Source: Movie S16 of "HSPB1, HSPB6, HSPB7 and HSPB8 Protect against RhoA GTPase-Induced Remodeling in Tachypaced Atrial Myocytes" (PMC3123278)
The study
The authors use HL-1 cells, a mouse atrial myocyte line, as a culture model of atrial fibrillation. They pace them electrically at a fast rate (4 Hz, tachypacing) or a normal rate (1 Hz), overexpress individual human small heat shock proteins (HSPB1 to HSPB10), and study calcium transients, the actin cytoskeleton and RhoA activity.

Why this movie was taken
It is part of a series on whether the effect of other HSPB members depends on the cells' own HSPB1. These cells received HSPB1 siRNA (5 days in all), were transfected with HSPB7 one day before pacing, and were tachypaced at 4 Hz for 8 h. A companion movie shows mock-treated cells with HSPB7. Single panel, green: Fluo-4, a calcium dye, brighter when calcium rises. Spinning-disk (Nipkow) confocal, 40x objective, 37 °C; according to the methods, cells are stimulated at 1 Hz during recording. The caption gives 2 ms between images; 200 frames would then span only about 0.4 s, so the true timing is uncertain. No scale given.

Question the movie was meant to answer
What do the calcium transients look like after tachypacing in HSPB7-transfected myocytes treated with HSPB1 siRNA?

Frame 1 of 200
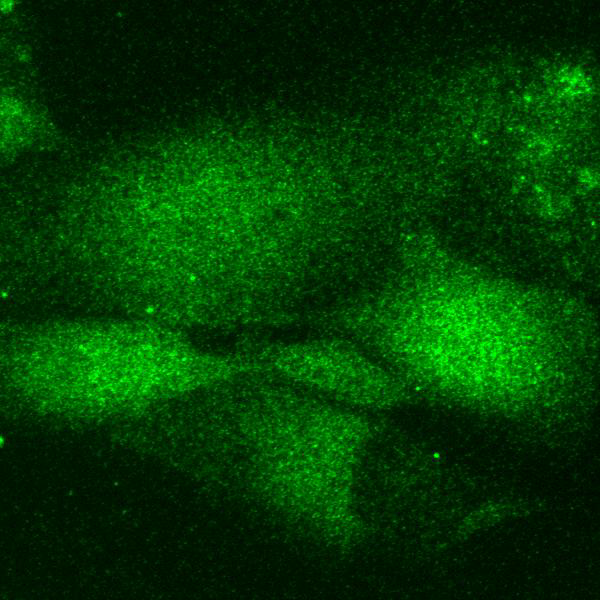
These HL-1 atrial myocytes convert each electrical stimulus into a brief calcium rise: depolarisation opens L-type channels, the entering calcium triggers further release from the sarcoplasmic reticulum through ryanodine receptors, and SERCA and the sodium-calcium exchanger then clear it. Fluo-4 reports that cycle. In this culture model of atrial fibrillation, hours of 4 Hz pacing are known to shrink the transient, partly through actin remodelling and loss of L-type current. Here the cells carry HSPB7 while their own HSPB1 has been targeted by siRNA, so the test is whether HSPB7 can preserve calcium release without its relative; how complete the knockdown is cannot be seen.

The myocytes may already be part-way through a beat, because Fluo-4 shows in thin cytoplasm, such as the large cell's extension and the corner of a faint flat cell, as well as in the thick cell centres; one frame without a baseline cannot settle this. There is no wavefront or local release site. The neighbours lie close together, some tapering into contact, so gap-junction coupling is plausible. Their brightness differs, but with a single-wavelength dye this may reflect loading or cell thickness as much as calcium. One cell at the edge of the group holds its dye in clumps and puncta, which suggests dye trapped in organelles or a stressed cell. The informative measure will be each cell's rise above its own baseline.

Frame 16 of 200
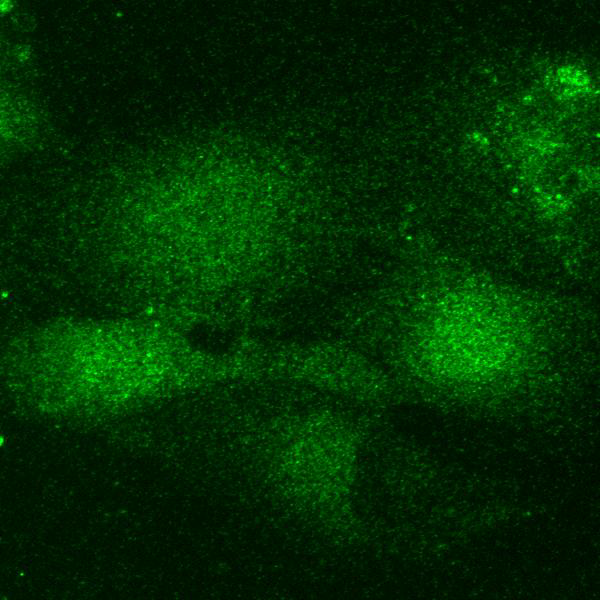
The myocytes are clearing calcium from a beat already under way in the first image. Fluo-4 falls through the interval in the large cell, both bright neighbours, the small spindle cell and the cell below it; the brief gain over the first images also appears in dye that does not follow the beat, so it is flicker in the recording, not further release. This near-synchronous decline fits a shared stimulus, with or without gap-junction coupling. SERCA reuptake and sodium-calcium exchange probably drive it. The clumped cell at the edge shows no comparable fall, which argues against bleaching and suggests it is not responding.

Signal fades most from the thin cell margins and lingers as a rounded central zone. This could be the nucleus and perinuclear cytoplasm; in paced neonatal mouse ventricular myocytes, nuclear calcium falls more slowly than cytoplasmic calcium (PMC4405540). Greater cell thickness could also contribute. At 2 ms per image this decay would take about 30 ms, implausibly fast for HL-1 cells, so the true interval is probably longer. Calcium release and removal persist here, but amplitude needs a clear baseline.

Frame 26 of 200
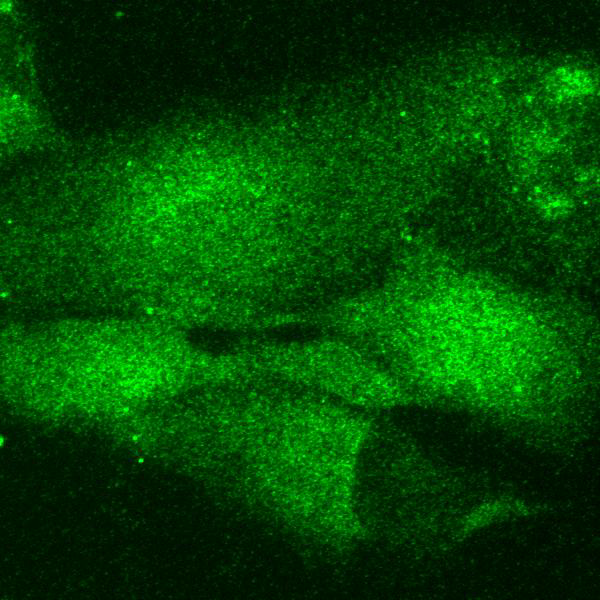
The myocytes finish clearing calcium and then fire a new beat. Fluo-4 is at its diastolic level at frame 24, starts up at frame 25 and is high by frame 26 in the large cell, both bright neighbours, the spindle cell and the cell below it, and in a faint flat cell beside that one. No wavefront is resolved, so a common stimulus probably opens L-type channels in all of them and triggers ryanodine-receptor release almost together. The fast rise after a slow decay is typical of such release.

Thin peripheral cytoplasm leads: at frame 25 the large cell's extension has made about two thirds of its rise while the large cell's centre has made little more than a quarter. It also gains proportionally more than the already bright centres. This favours slower calcium exchange in the nuclear region over thickness alone. The bright clumps of the edge cell hardly change, though diffuse signal rises beside them.

At least 24 images separate this upstroke from the previous one, so under 1 Hz pacing each image would last no more than about 40 ms. Stimulus-release coupling clearly survives tachypacing here, but HSPB7's contribution needs the control movies.

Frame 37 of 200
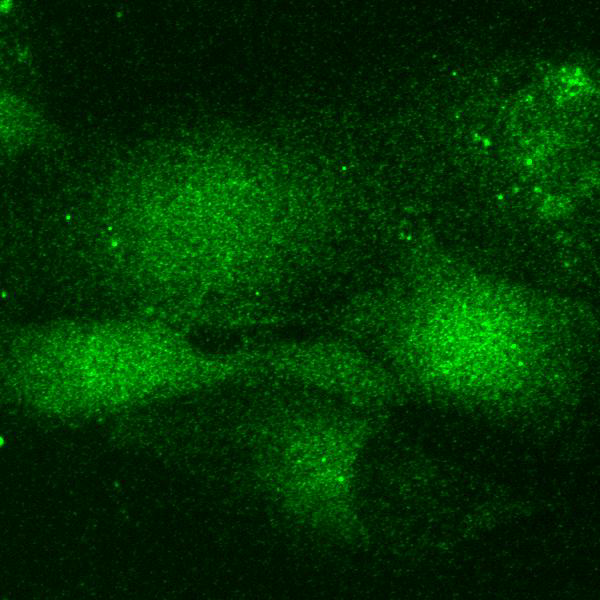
The myocytes pass the crest of this beat and clear its calcium, with no second release before frame 37. The peripheral cytoplasm crests first, at about frames 27 to 28, and empties first: Fluo-4 has largely faded from the large cell's thin margins and the faint flat cell, while the bright right-hand neighbour's centre stays close to its maximum until about frame 33 before declining.

In the large cell and its left-hand neighbour, signal is uneven beside the centre at frame 26, then settles into a smoother rounded zone that outlasts the margins. This strengthens the case for calcium entering the nucleus late, by diffusion through nuclear pores, and leaving slowly, although thickness and out-of-focus light still contribute. SERCA and sodium-calcium exchange probably clear the cytosol.

Diffuse signal beside the edge cell also falls, so it may come from a responding neighbour's thin extension. The edge cell's clumps stay in place; their small changes from image to image are within noise. Rapid release and slower removal persist, but HSPB7's contribution remains untested here.

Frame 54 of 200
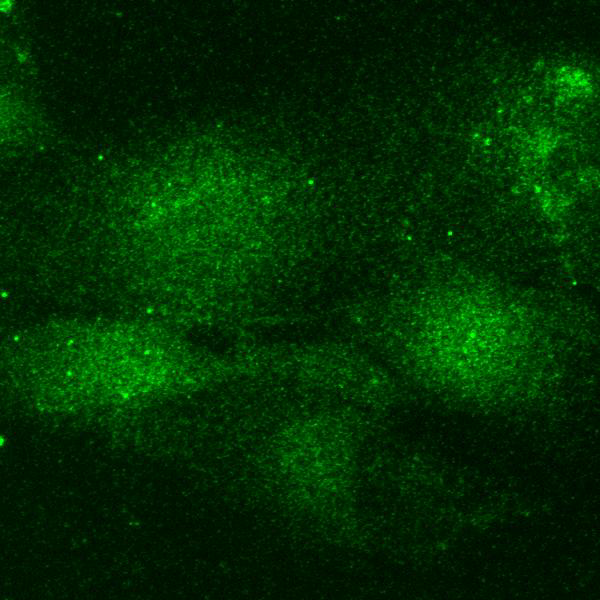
The myocytes remain in diastole, drawing calcium down towards rest without a second release. Fluo-4 falls in the large cell, both bright neighbours, the spindle cell and the cell below it. The right-hand neighbour's tapering extension fades almost into background by about frame 45, while its centre declines more gradually and still stands out at frame 54. Much of the visible loss comes by frame 45 and the rest is shallower, as expected when SERCA and sodium-calcium exchange slow as their substrate runs low. The lingering centres fit slow nuclear calcium loss, though cell thickness also keeps them bright.

The edge cell's clumps keep their place and brightness while the others decline, so bleaching is an unlikely cause and trapped dye remains plausible.

Nearly 30 images have now passed since the upstroke at frame 25 without another. Each image would then last about 35 ms or less if pacing is 1 Hz. The absence of extra releases suggests quiet diastole in these cells, but not that HSPB7 is responsible.

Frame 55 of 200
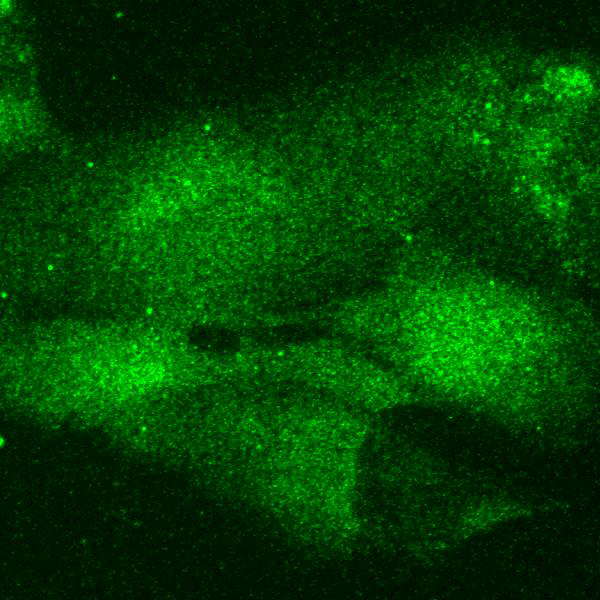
The myocytes fire another beat, and frame 55 catches the upstroke part-way. Fluo-4 jumps together in the large cell, both bright neighbours, the spindle cell and the cell below it. A calcium wave spreading from one site would normally need many tens of milliseconds or more to cross a cell, so this rise better fits depolarisation opening L-type channels, which trigger ryanodine receptors at many sites at once.

Thin cytoplasm again leads and gains most relative to its resting level, so cell borders reappear, while the large cell's centre has made only about a quarter of its rise. The cell below ends sharply against the faint flat cell, whose tapered corner roughly doubles its signal although it remains dim. Thinness or poor dye loading could explain that dimness. The edge cell's clumps stay largely unchanged while diffuse signal beside them rises.

Upstrokes begin at frames 25 and 55, so the interval is 30 images, or about 33 ms per image if pacing is 1 Hz.

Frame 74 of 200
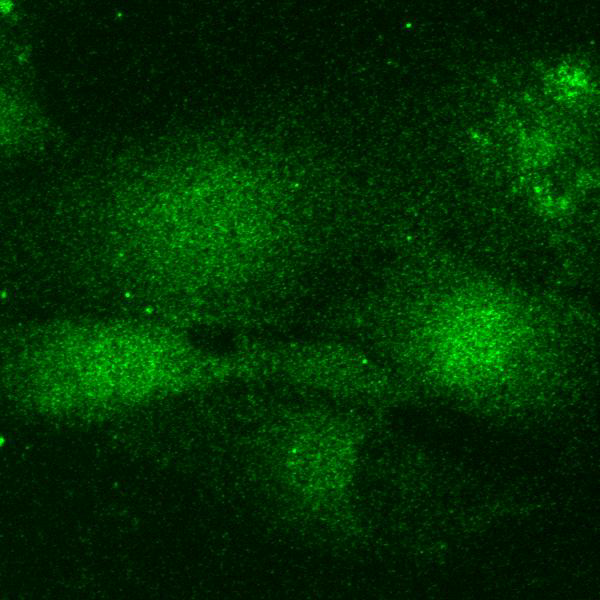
The myocytes complete their calcium release and return to clearance. Fluo-4 climbs further to about frame 58 in the large cell, both bright neighbours, the spindle cell and the cell below, then falls steadily.

Calcium rises first in thin cytoplasm, next along a bright line beside the large cell's centre, and last in the centre itself, which has filled in by about frame 58. That rounded zone then outlasts the margins, as in the previous beat. The left-hand neighbour likewise changes from uneven to smooth. This repeated order supports cytosolic release followed by diffusion into the nucleus and slow exit, which thickness alone would not produce.

The faint flat cell's tapered corner and the right-hand neighbour's thin extension have largely emptied by frames 68 to 71, probably through SERCA and sodium-calcium exchange. No extra release interrupts the decay, and the edge cell's clumps persist without following it.

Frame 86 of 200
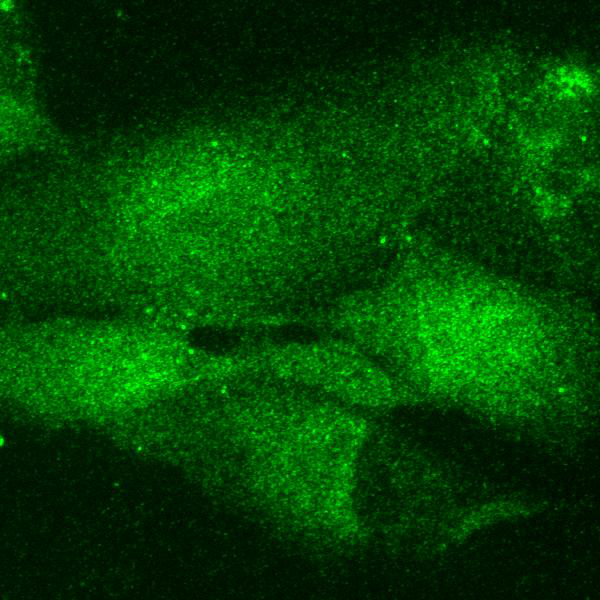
The myocytes complete their diastolic clearance and fire a third resolved beat, again almost together. Fluo-4 drifts down slowly through frame 84, starts up at frame 85 and jumps further by frame 86 in the large cell, both bright neighbours, the spindle cell and the cell below. Upstrokes beginning at frames 25, 55 and 85 are 30 images apart, so these cells follow a steady rhythm with one release per interval. This is consistent with capture of the 1 Hz stimulus, although HL-1 clones can also beat on their own at 1 to 1.5 Hz (PMC3938655).

Calcium again appears strongly in cytoplasm that had emptied: the cell below brightens to its sharp border, the flat cell lights up mainly in its tapered corner, and the line beside the large cell's centre stands out because the centre lags. This pattern fits widespread ryanodine-receptor release, with nuclear filling probably lagging. The diffuse signal beside the clumped cell now looks continuous with the large cell, supporting a thin extension as its source.

Regular beating shows preserved excitation, not preserved amplitude, so HSPB7's effect remains unresolved.

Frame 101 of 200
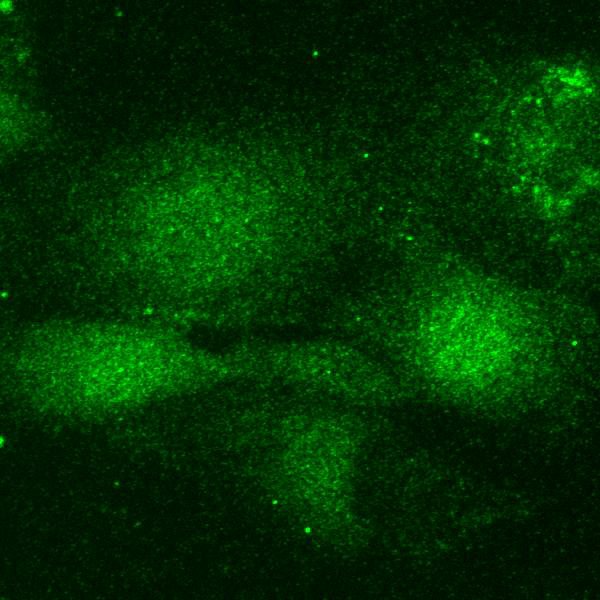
The myocytes reach the crest of the third beat and clear most of its calcium, without a second release. The cytosol crests at about frames 87 to 88: the large cell's extension and the flat cell's corner are already falling by frame 91, while the right-hand neighbour stays near its maximum until about frame 94. At my inferred 33 ms per image, thin cytoplasm crests 70 to 100 ms after the upstroke and has lost half its rise by about 250 ms, a plausible pace for SERCA and sodium-calcium exchange; the rounded centres take roughly twice as long.

The large cell's centre again catches up with its surroundings by frame 87 to 89, supporting late nuclear filling. The flat cell's corner is nearly empty by frame 96, and the spindle cell and the cell below lose their sharp borders by frame 101, while the bright neighbours' centres persist.

As the large cell's thin extension empties, the edge cell's clumps stand out as a retained pattern, fitting trapped dye. The three beats follow a similar course, with no obvious alternation, but HSPB7's contribution stays untested.

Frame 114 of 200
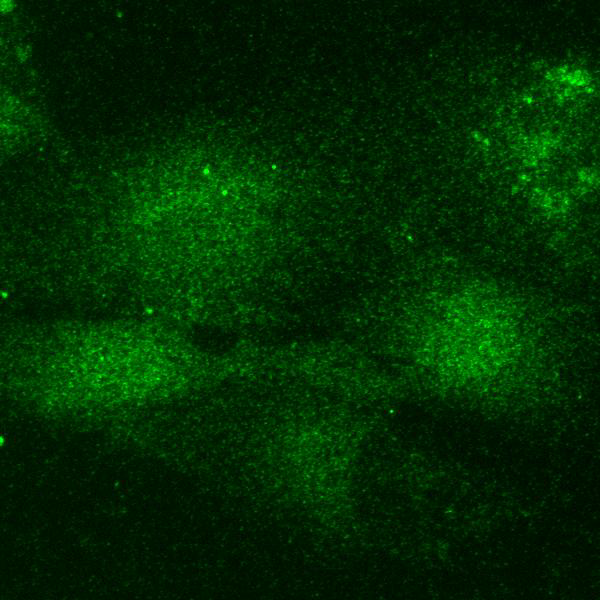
The myocytes are in late diastole, with calcium drifting down towards rest and no new release. Fluo-4 falls modestly from frame 101 to frame 114 in the large cell, both bright neighbours, the spindle cell and the cell below, far less than it fell just after the crest. This shallow tail recurs after each beat, as expected when SERCA and sodium-calcium exchange work on little remaining calcium. The right-hand neighbour's centre dims most visibly while its thin cytoplasm, already nearly empty, has little left to lose; this fits slow nuclear calcium exit, although cell thickness contributes.

At frame 114 a thin bright line crosses the large cell beside its centre although calcium is at rest. It is therefore a standing feature, perhaps a fold or thicker cytoplasm along the nuclear edge, and not an early release site. No cell fires early or alone, so the cells stay quiet between stimuli, though this cannot be credited to HSPB7.

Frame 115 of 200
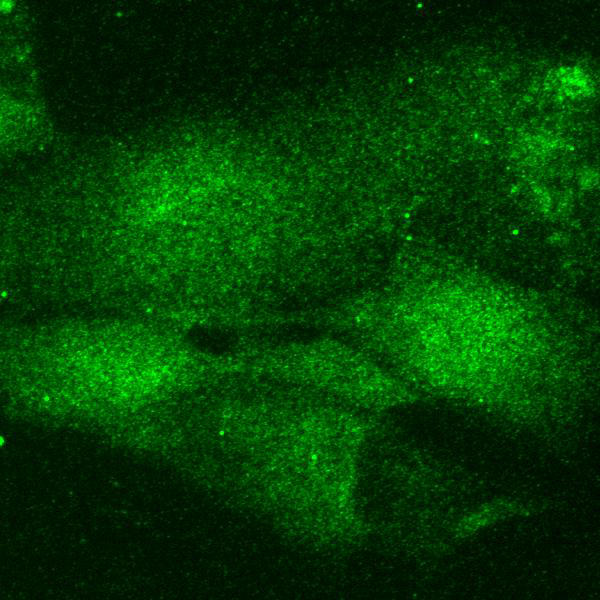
The myocytes fire a fourth resolved beat, exactly on the schedule set by the earlier ones: upstrokes beginning at frames 25, 55, 85 and 115 are 30 images apart, so 1 Hz capture without dropped beats remains the best reading. Between two consecutive images, Fluo-4 jumps in the large cell, both bright neighbours, the spindle cell and the cell below, whose borders sharpen as thin cytoplasm refills. The flat cell again brightens mainly in its tapered corner, a gain that is small in absolute terms but large relative to its resting level.

The large cell's centre lags the cytoplasm beside it, which makes the standing line there more conspicuous, as expected if ryanodine-receptor release fills the cytosol before the nucleus. Simultaneity here does not separate direct stimulation from gap-junction conduction: parental HL-1 layers conduct at about 20 mm per second (PMC3938655), fast enough to cross about 0.6 mm, probably more than this group, within one image of about 33 ms. The edge cell gains only diffuse glow around its clumps, still fitting trapped dye. HSPB7's contribution needs the control movies.

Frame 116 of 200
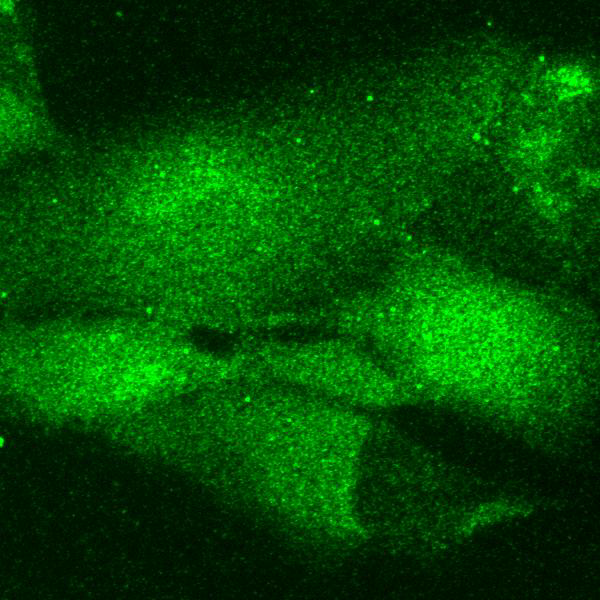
The myocytes are still loading their cytoplasm with calcium, so frame 115 caught this upstroke part-way rather than complete. Fluo-4 rises again in one image, most strongly in the right-hand neighbour, whose centre and surrounding cytoplasm both brighten. The left-hand neighbour, the cell below and the flat cell's tapered corner also gain. Ryanodine-receptor release is probably still outrunning SERCA and sodium-calcium exchange, though Fluo-4's binding kinetics and the image exposure can also stretch the apparent rise.

The large cell gains less, and its presumed nucleus has made about 70% of its rise while its thin extension is already near its crest. The right-hand neighbour shows the same order: its centre, bright even at rest, has made roughly 60% of its rise when its margins have made about 75 to 95%. A slowly filling nucleus would produce this lag in both cells, although out-of-focus cytoplasm blurs it.

The unequal gains cannot be ranked as release strength, since resting signal and dye loading differ between cells. The edge cell again gains only diffuse signal around its clumps.

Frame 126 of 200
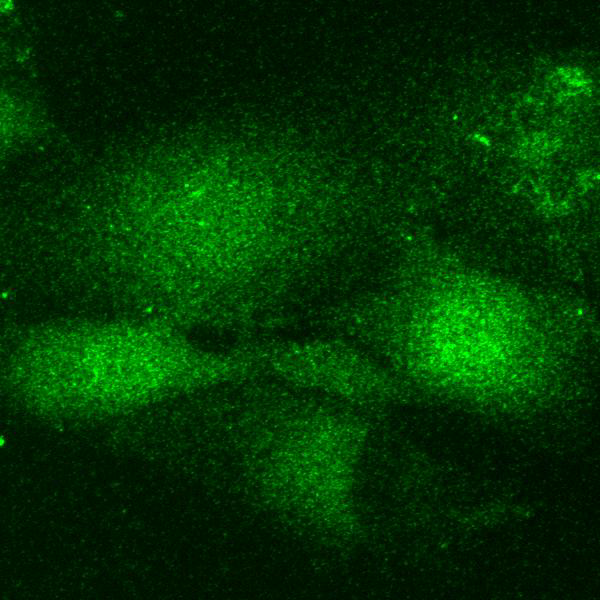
The myocytes pass the crest of the fourth beat and switch from net release to net clearance, first in thin cytoplasm and last in the cell centres. Fluo-4 stays high to about frame 119 in most of the responding cells and then falls, with no second release. The flat cell's tapered corner and the large cell's thin extension are almost empty by frame 126, probably because SERCA and sodium-calcium exchange clear a thin layer of cytoplasm quickly.

The large cell's centre has filled to a smooth dome by frame 118, repeating the late filling of its presumed nucleus. In the right-hand neighbour, cytoplasm fades from frame 121 while a rounded centre stays bright to about frame 124. With the lag in its rise, this slow loss fits a nuclear calcium pool, with cell thickness adding to the contrast.

As the surrounding signal drops, the edge cell's clumps stand out unchanged, suggesting dye held in organelles. This beat's course resembles the earlier ones, without obvious alternation.

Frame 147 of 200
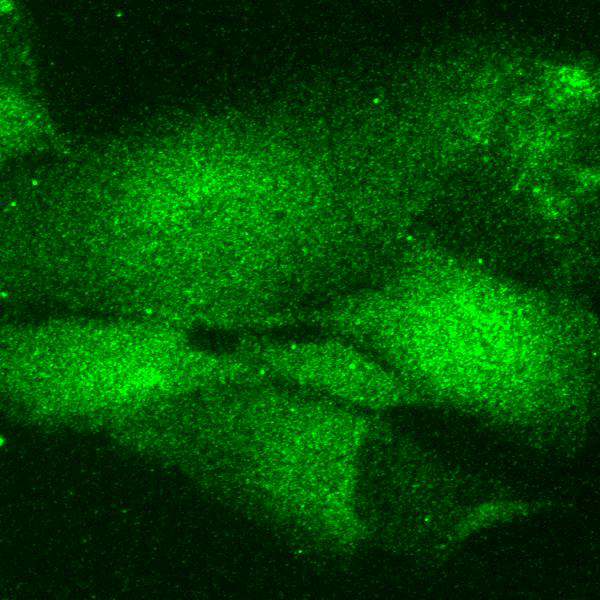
The myocytes finish clearing the fourth beat and then fire a fifth, with no extra release between. Fluo-4 sinks in every responding cell to a shallow late-diastolic level by frames 140 to 143. Thin cytoplasm is largely empty by about frame 133, while the right-hand neighbour's rounded centre keeps dimming to the end, as slow nuclear calcium loss would produce.

The next upstroke begins at frame 145, again 30 images after the last, so capture at the inferred 1 Hz continues. Calcium has refilled thin margins and the flat cell's tapered corner. A cell at the opposite edge of the group from the clumped one shares this beat, as it has each earlier one, so the shared rhythm extends further.

On the upstroke the large cell's centre lags the cytoplasm around it, and the left-hand neighbour shows a bright patch at one side of its centre that is not prominent at rest. Both fit release from sarcoplasmic reticulum outside the nucleus before the nucleus fills. Release remains regular and cell-wide, though HSPB7's part in that is still untested.

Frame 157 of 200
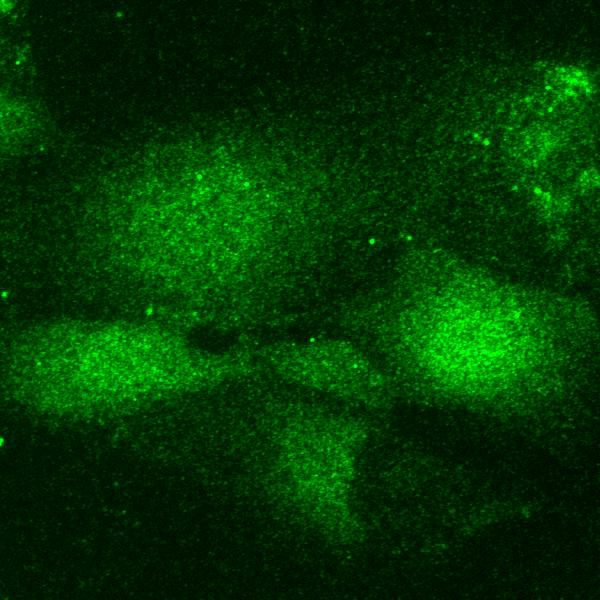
The myocytes pass the crest of the fifth beat and turn to net calcium clearance. Fluo-4 is high at frames 148 to 149, then falls in the responding cells, including the one at the opposite edge of the group, so that cell shares the decay as well as the upstroke; the right-hand neighbour's centre holds out longest. That neighbour looks slightly brighter at frame 152 than at 150, but this is within whole-field flicker and does not indicate a second release.

Thin cytoplasm again empties first: the flat cell's tapered corner is fading by frames 150 to 152 and nearly gone by 156, and the large cell's extension fades over the same images, probably through SERCA and sodium-calcium exchange. The left-hand neighbour's bright patch fades and the large cell's centre evens with its surroundings over these images, consistent with calcium equilibrating into the nucleus. The right-hand neighbour's centre stays bright as its margins fade, as a slow nuclear pool or greater thickness would cause.

Decay is again orderly, without obvious alternation; HSPB7's role needs the controls.

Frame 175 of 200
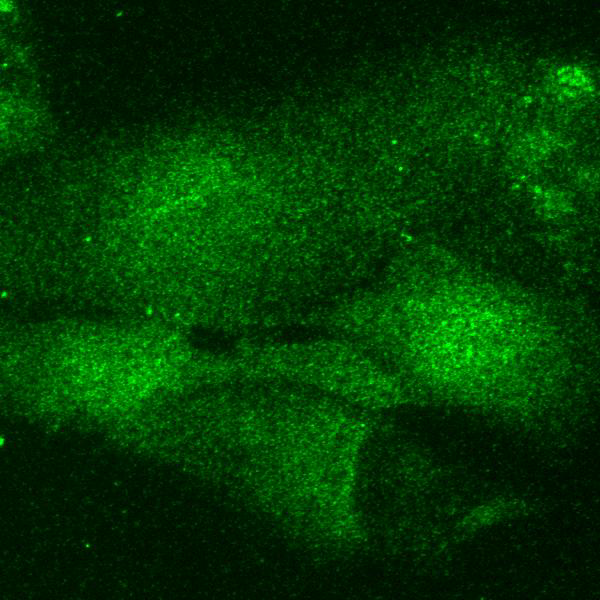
The myocytes complete their fifth clearance and fire a sixth beat. Fluo-4 falls quickly in all responding cells to about frame 166, then flattens through frame 174, as extrusion and reuptake slow with little calcium left. The upstroke begins at frame 175, again 30 images after the last, with no early or extra release.

Calcium refills the thin cytoplasm first: the cell below regains its sharp border and the flat cell's corner lights up, while the standing line beside the large cell's centre sharpens because the centre lags. The right-hand neighbour's centre is dimmer than at frame 157 although its thin cytoplasm is brighter. Fixed thickness cannot explain that reversal, so it supports a lagging nuclear pool there too.

The edge cell's puncta neither move nor brighten with the upstroke; only diffuse signal rises around them, which fits trapped dye beside a responding neighbour's extension. HSPB7's contribution remains untested.

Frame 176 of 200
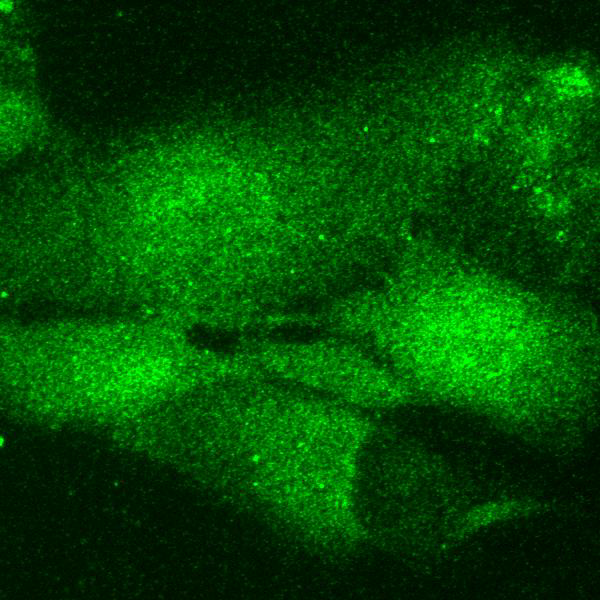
The myocytes are still in the rising phase of the sixth beat, with calcium release outpacing removal, so frame 175 caught this upstroke part-way. Fluo-4 gains again in one image, most strongly in the right-hand neighbour, and also in the left-hand neighbour, the cell below, the flat cell's tapered corner and the cell at the opposite edge. The gaps between cells stay dark.

In the right-hand neighbour, the dimmer centre starts to catch up with its surroundings but has still made only about two thirds of its rise. In the large cell, the centre brightens towards the level of the line beside it, so the signal looks like a broader dome. Both fit calcium spreading from perinuclear release sites into the nucleus, although continued release above and below it could contribute within about 33 ms.

The edge cell's puncta hold the same positions while calcium climbs around them, so they show neither a calcium response nor beat-linked movement. HSPB7's contribution is still untested.

